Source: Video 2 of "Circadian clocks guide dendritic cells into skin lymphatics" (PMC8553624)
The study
The authors ask whether dendritic cell migration from mouse skin into lymphatic vessels depends on time of day, and test the roles of the tissue and of the cells themselves.

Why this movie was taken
It is one of a pair of live "crawl-in" recordings, on ears collected at ZT7 (day, Video 1) or ZT19 (night, this one; ZT = hours after lights on, 12 h light/12 h dark). LPS-activated, dye-labelled mouse bone-marrow-derived dendritic cells (BMDCs, green) were placed on a split ear for 10 min and unbound cells washed off. Red is laminin (basement membrane), stained beforehand; it is not specific to lymphatic vessels. Single panel, imaged at 37 °C as stacks 30–40 µm deep. The printed clock (h:min:s) runs from 0 to 45 min; 46 frames suggest about 1 min per frame, but the methods say 100 s, so the interval is unsure. Scale bar 100 µm.

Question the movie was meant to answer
How do BMDCs move in ZT19 ear skin, in speed, direction and distance, and where do they go relative to the vessels?

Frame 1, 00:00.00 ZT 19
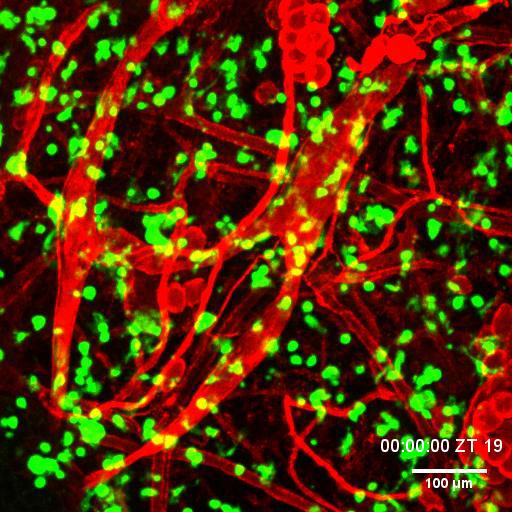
This is the dermis of a split mouse ear, collected at night and seeded with dendritic cells that must find their own way through it. Laminin marks basement membranes in general: it outlines broad, branching vessels roughly 40–80 µm wide, narrower tubes that are probably blood vessels, and clusters of rounded cells that look like adipocytes. The widest, irregular trunks are candidate lymphatics, but laminin alone cannot settle that.

In other work, LPS-activated dendritic cells raise CCR7 and crawl along CCL21 that lymphatic endothelium secretes and holds in the nearby matrix. They then squeeze through gaps in the thin lymphatic basement membrane, largely without integrin adhesion to the matrix. The recording asks how fast, how directly and how far the BMDCs travel in ZT19 skin, and whether they end up at these vessels.

At clock zero the BMDCs are scattered throughout the interstitium, singly and in clumps. Many are still round, about 15 µm across, as expected of cells that have only recently landed; others are elongated and may already be polarizing. Numerous BMDCs overlie the broad trunks, but in a projection 30–40 µm deep they could be above, against or inside the wall. Neither movement nor entry can be judged yet.

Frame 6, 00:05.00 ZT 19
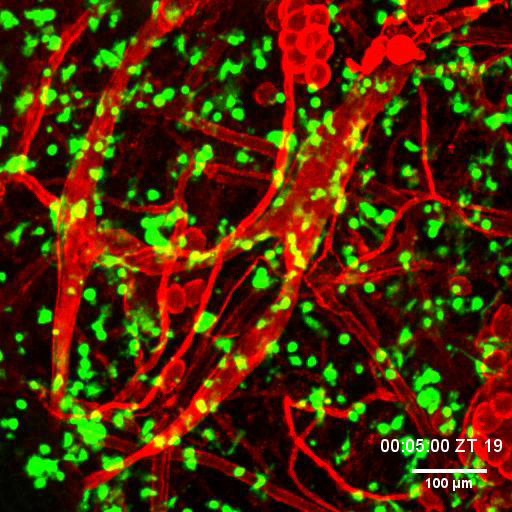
The BMDCs are beginning to polarize and crawl, but unevenly. Beside the right-hand broad trunk, a compact cell stretches into a bean shape with little net travel, and the clump nearest the wall loosens into smaller bodies. Farther out, other clusters open into separate cells, some with thin processes. This fits actin-driven protrusion and cells letting go of one another, though BMDCs sinking deeper or leaving the imaged stack could also thin a clump.

Many round BMDCs stay where they landed, while the more mobile ones shift roughly 10–20 µm, or about 2–4 µm/min by the printed clock (slower if frames are 100 s apart). The vessels hold still, so these are cell movements rather than tissue drift.

BMDCs overlying the trunk also change shape and rearrange, so some there are motile. No common heading toward the vessels is evident yet, and the projection cannot show whether any BMDC has crossed the wall. The round cells are probably still waiting for a foothold or a chemokine cue.

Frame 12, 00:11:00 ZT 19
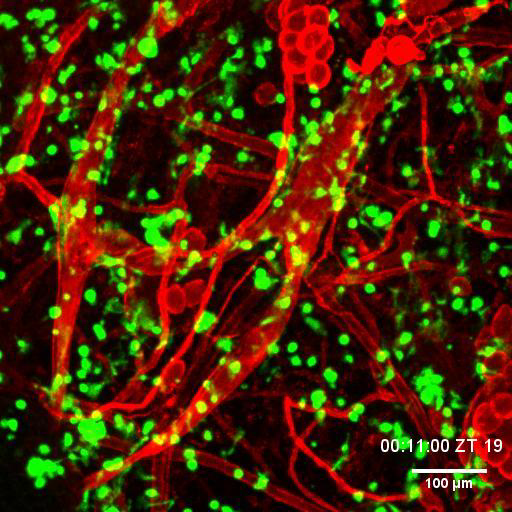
Some BMDCs now reach the broad trunks and spread along their walls, while most of the population barely travels. Along the inner flank of the left trunk, slender cell bodies build up over several minutes into a broken line parallel to the wall. This suggests that BMDCs arriving there elongate and crawl along the basement membrane, perhaps probing for gaps or following locally held CCL21. Lower on the same trunk, a round BMDC just outside the wall shifts about 10–15 µm and comes to overlap its edge, roughly 2 µm/min by the printed clock. On the right trunk, cells rearrange and some become more compact, without clear flow in one direction.

Far from the vessels, one large clump turns ragged as its cells reshape, yet many round BMDCs stay put. The large body that appears over the upper left trunk within a minute probably settled from above; crawling is too slow. Entry into a lumen remains unproven.

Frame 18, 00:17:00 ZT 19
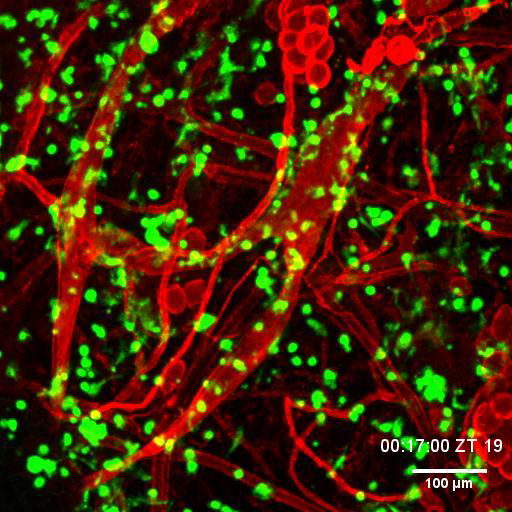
BMDCs are now working mainly at the broad trunks: they stretch along the walls, and some come to overlap the vessel itself. On the upper flank of the right trunk, a BMDC draws out into a slender body along the basement membrane. The round BMDC that had just reached the left trunk's outer wall flattens there, lengthening along the wall with part of its body over the vessel. Lower on the right trunk, a small BMDC near the flank creeps obliquely across the vessel outline, about 12 µm in six minutes. The line of slender cells beside the left trunk also thins, while overlap with that vessel persists. This would fit cells probing the wall for gaps, but the projection could equally show cells climbing over the vessel.

BMDCs within the trunk outlines shift only about 10–15 µm and share no direction, so nothing suggests they are being carried by lymph flow. Away from the trunks, one loose cluster extends branched processes, yet many round cells and large clumps stay put. Probably contact with the wall, or chemokine held near it, favours movement, though differences in cell viability or depth could also contribute.

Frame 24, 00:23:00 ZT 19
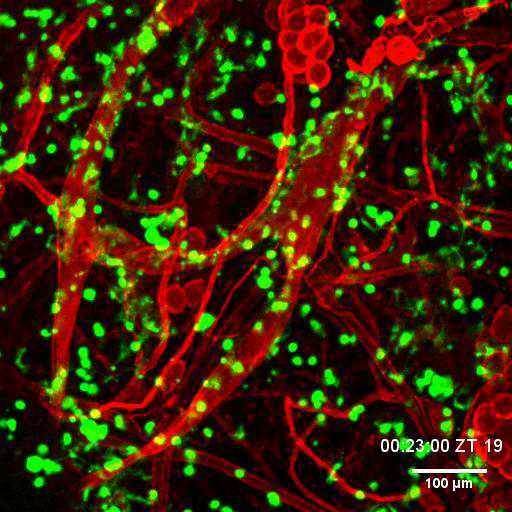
The BMDCs mostly keep reshaping with little net travel, but one now crawls well: outside the lower left trunk, a small BMDC with a changing leading process advances about 30 µm in six minutes (roughly 5 µm/min by the clock) and touches the outer wall. That approach fits guidance by CCL21 held near a lymphatic, though one path could be chance. A second BMDC behind it also crawls, with frequent changes of shape.

Activity is less restricted to the broad trunks than I suggested at 17 min. Along a narrow, probably blood, vessel low in the field, one BMDC advances about 20 µm (roughly 3 µm/min), slipping off its edge. On another narrow tube, a round cell elongates obliquely across the wall and barely moves on. Contact with a vessel alone therefore does not show lymphatic homing.

In the interstitium, a branched cluster breaks into separate elongated cells, while a large clump rearranges into rounded lobes without dispersing, as cells would that push out protrusions while still stuck to neighbours.

At the right trunk, a tight group by the branch point separates, and a cell near the upper flank flattens into a thin, hollow-looking outline, probably a spread veil, though damage is possible. Most BMDCs overlying the trunks shift only slightly, so still nothing suggests transport by lymph, and entry remains unproven.

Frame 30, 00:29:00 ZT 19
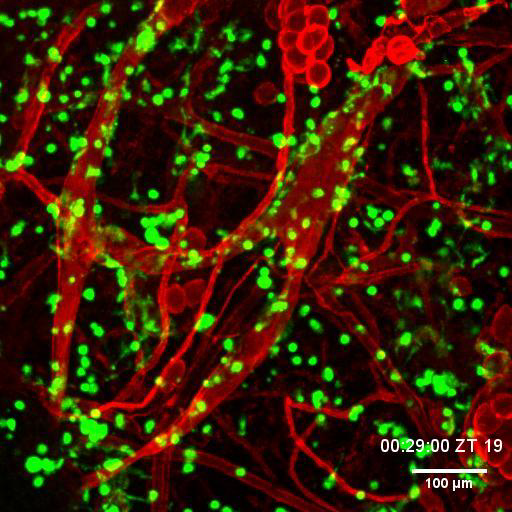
The BMDC that touched the lower left trunk's outer wall now crosses it in projection. It straddles the basement membrane, passes a round BMDC parked there, stretches over the vessel, and by 29 min has gathered into a compact body near the opposite side, about 30 µm on in six minutes (5 µm/min by the clock). This is what squeezing through a wall gap into the lumen would look like, but a cell crawling over or under the vessel would look the same without depth. Its speed matches the 4–5 µm/min reported for dendritic cells in skin (PMC8161367).

Many other BMDCs alternate between stretching and rounding up, so their activity yields little travel. Higher on the left trunk, a drawn-out BMDC contracts into a compact, angular body almost in place, while a thin cell lengthens along the nearby wall. In the interstitium beside this trunk, one slender BMDC extends toward the vessel and then dims, perhaps by sinking deeper. Such cycles suggest protrusion and actomyosin contraction without sustained polarity.

On the right trunk, several round cells hold position, so nothing suggests lymph transport, though flow is probably weak in an excised ear. The BMDC that crossed a narrow tube obliquely has rounded up there, so brief stretching is a poor sign of entry. Away from the trunks, one clump separates into round cells without dispersing.

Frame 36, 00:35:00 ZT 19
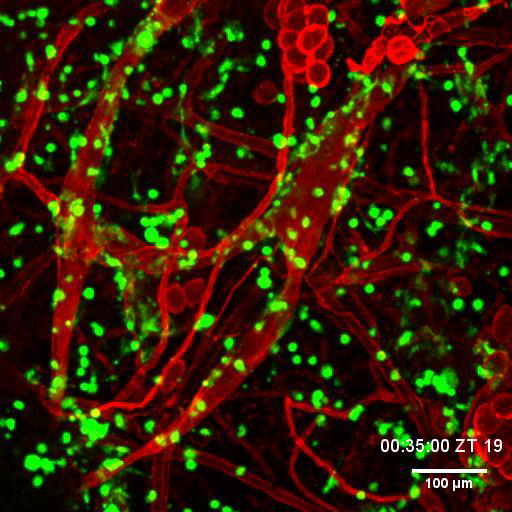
Some BMDCs crawl well once they break free of neighbours, but their routes still vary. At the narrow-vessel junction beside the left trunk, one cell pushes a wedge-shaped front out of a clump, detaches within a few minutes, then crosses open interstitium with small, changing processes. It gains roughly 15–20 µm in six minutes (about 3 µm/min by the clock), leaving the narrow vessel in the general direction of the broad trunk. That would fit a weak CCL21 cue, but one short path could equally be a random walk.

Lower on that trunk, the BMDC that crossed the wall outline has rounded up and stays over the vessel near its inner wall, moving less than 10 µm. A blurred, elongated body gradually appears just beside it, outside the inner wall; this could be another cell at a different depth, or part of the same cell passing beyond the vessel. On the outer wall, the BMDC that arrived by 11 min shifts about 10 µm inward to overlap the trunk's edge, though entry remains unproven.

In the interstitium between the trunks, a branched BMDC draws into a thread tens of µm long, probably squeezing between collagen fibres with its body held back. The round cells over the right trunk and the large clumps barely move, so the population remains split between few movers and many stationary cells.

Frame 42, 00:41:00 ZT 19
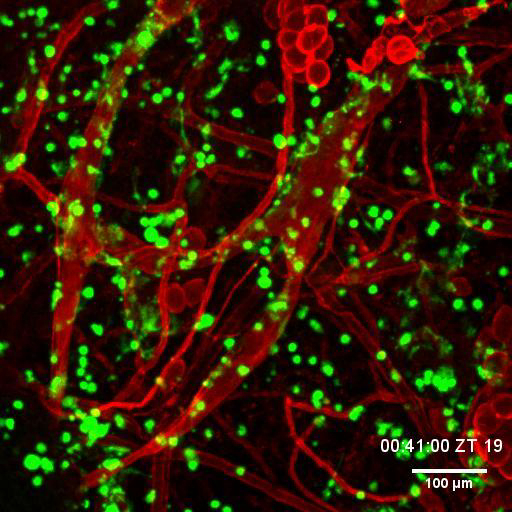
A small minority of BMDCs keep crawling while most stay anchored. The BMDC that left the clump at the narrow-vessel junction continues across open interstitium, gaining another 25–30 µm (about 4–5 µm/min by the clock) and nearing the left trunk with a branched, changing outline. Its steady heading, like that of the BMDC that reached the lower left trunk earlier, makes a guidance cue somewhat more likely, though two cells are not evidence for the population.

That earlier arrival shrinks from a compact body over the vessel to a small knob joined to a slender strand about 40 µm long, lying along the inner wall. It may be stretching along the wall from inside or outside; either way it is crawling, not being carried off by lymph. On the outer wall, another BMDC stays drawn out along the basement membrane, still attached some 30 minutes after arriving.

On the lower right trunk, an oval body becomes ragged with streaked edges, probably new protrusions, while another BMDC slips roughly 10 µm. Depth relative to the wall remains unresolved.

Away from the trunks, two small clusters loosen into round cells that hardly disperse. Most isolated round BMDCs do not move, so release from neighbours alone does not start migration; those cells may be unpolarized or no longer healthy.

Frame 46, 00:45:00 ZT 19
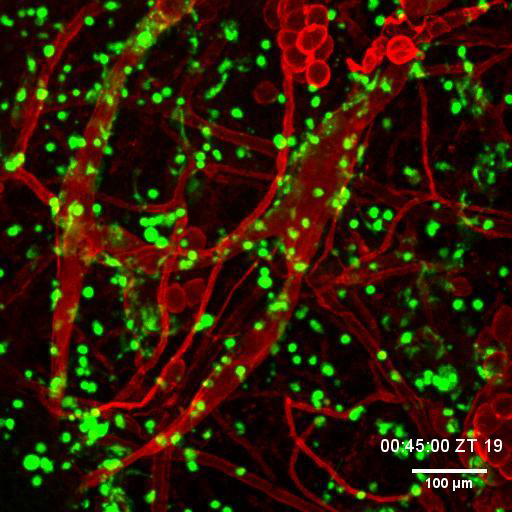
The BMDC that left the clump at the narrow-vessel junction now appears to touch the left trunk. Its body stops just outside the outer wall, against a slender BMDC already settled there, and gains only about 5–7 µm in four minutes. Fine processes reach the vessel edge, but some probably belong to that neighbour. Slowing at the wall fits a guided cell probing the basement membrane, yet its body stays outside, unlike that of the BMDC that passed over the lower left trunk near 25–29 min.

That earlier cell's strand shortens and thickens into a body at the inner wall, so it has remained attached to the vessel, inside or out.

On the right trunk's upper flank, the hollow-looking spread outline is lost and compact bodies lie there instead. This favours a veil retracted by a living cell over the damage I considered at 23 min. A nearby wall clump loosens into separate lobes.

In the interstitium, one round BMDC leaves its cluster, elongates and shifts about 10 µm, while most cells and large clumps stay put. Over 45 minutes, then, this ZT19 skin shows a few sustained journeys to the broad trunks against much local remodelling. Any day–night difference needs the ZT7 recording.

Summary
Activated dendritic cells crawl by protruding and contracting actin. In other work, CCR7 guides them along CCL21, which extends up to about 90 µm from lymphatics (PMC8161367), and they squeeze through gaps in the thin basement membrane. At 0 min the BMDCs lay scattered and clumped across the dermis, many already overlapping the broad laminin-outlined trunks, which are probably lymphatics. By 5–11 min clumps loosened, some cells polarized, slender bodies collected along the left trunk, and one BMDC reached its outer wall, where it stayed. From 17 to 29 min a second BMDC crawled to the lower left trunk, crossed its wall outline and came to lie over the vessel, while most others stretched and rounded up almost in place. From about 29 to 45 min a third left a clump, crossed open tissue and stopped at the left trunk's outer wall. Many round cells and large clumps hardly moved throughout. Freedom from neighbours and sustained polarity therefore probably both limit migration here. Overlap with the trunks was common from the start, so it does not by itself show arrival.

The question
The movie answers this partly. Most BMDCs barely travel: the median net shift is about 3 µm in ten minutes, and only about one step in ten exceeds 10 µm. Mobile cells reach roughly 2–6 µm/min by the printed clock (about 1–4 µm/min if frames are 100 s apart). The longest clear path, about 70 µm net from 15 to 29 min, ends over the left trunk; the clump-leaving cell covers about 45 µm net from 29 to 45 min. Direction shows a weak bias: of ten-minute moves over 8 µm starting within 100 µm of a broad trunk, about two-thirds end closer to it, against half expected by chance. The trunks' share of BMDC dye rises from about 17% to 21% by 23 min and then levels off, although the number of cell-sized spots over them hardly changes, so spreading may contribute. BMDCs also use narrow vessels. Entry is unproven, because the projection hides depth and laminin does not identify lymphatics. In the ZT7 recording (Video 1), followed the same way, slightly more ten-minute steps exceed 10 µm (about 15% against 10%), but one ear each, with different cell densities, cannot establish a day–night effect.

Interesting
1. Isolated round BMDCs, including a pair right of the right trunk, hold position from 0 to 45 min while others crawl. They may be unpolarized, poorly confined on the surface, or dying. I am confident they stay still, but not why. Viability dye, CCR7 staining and depth-resolved tracking would separate these.

2. Clumps often loosen into round cells that stay side by side; one near the right trunk becomes four separate cells by 35–45 min. Losing cell–cell adhesion may thus be separate from starting migration. Confidence is moderate, since cells may shift in depth, and the dye signal fades by about 40% over the movie, which makes crowded cells easier to tell apart. Seeding single cells against clumps, with an F-actin reporter, would test it.

3. Small, fine BMDC-dye bodies line the right trunk's upper flank from 23 to 45 min, and a lacy cluster persists far from it. They could be processes squeezed into matrix or wall gaps, or fragments of dying cells. Confidence in either is low. High-resolution stacks with LYVE-1, a membrane label and annexin V would distinguish them.

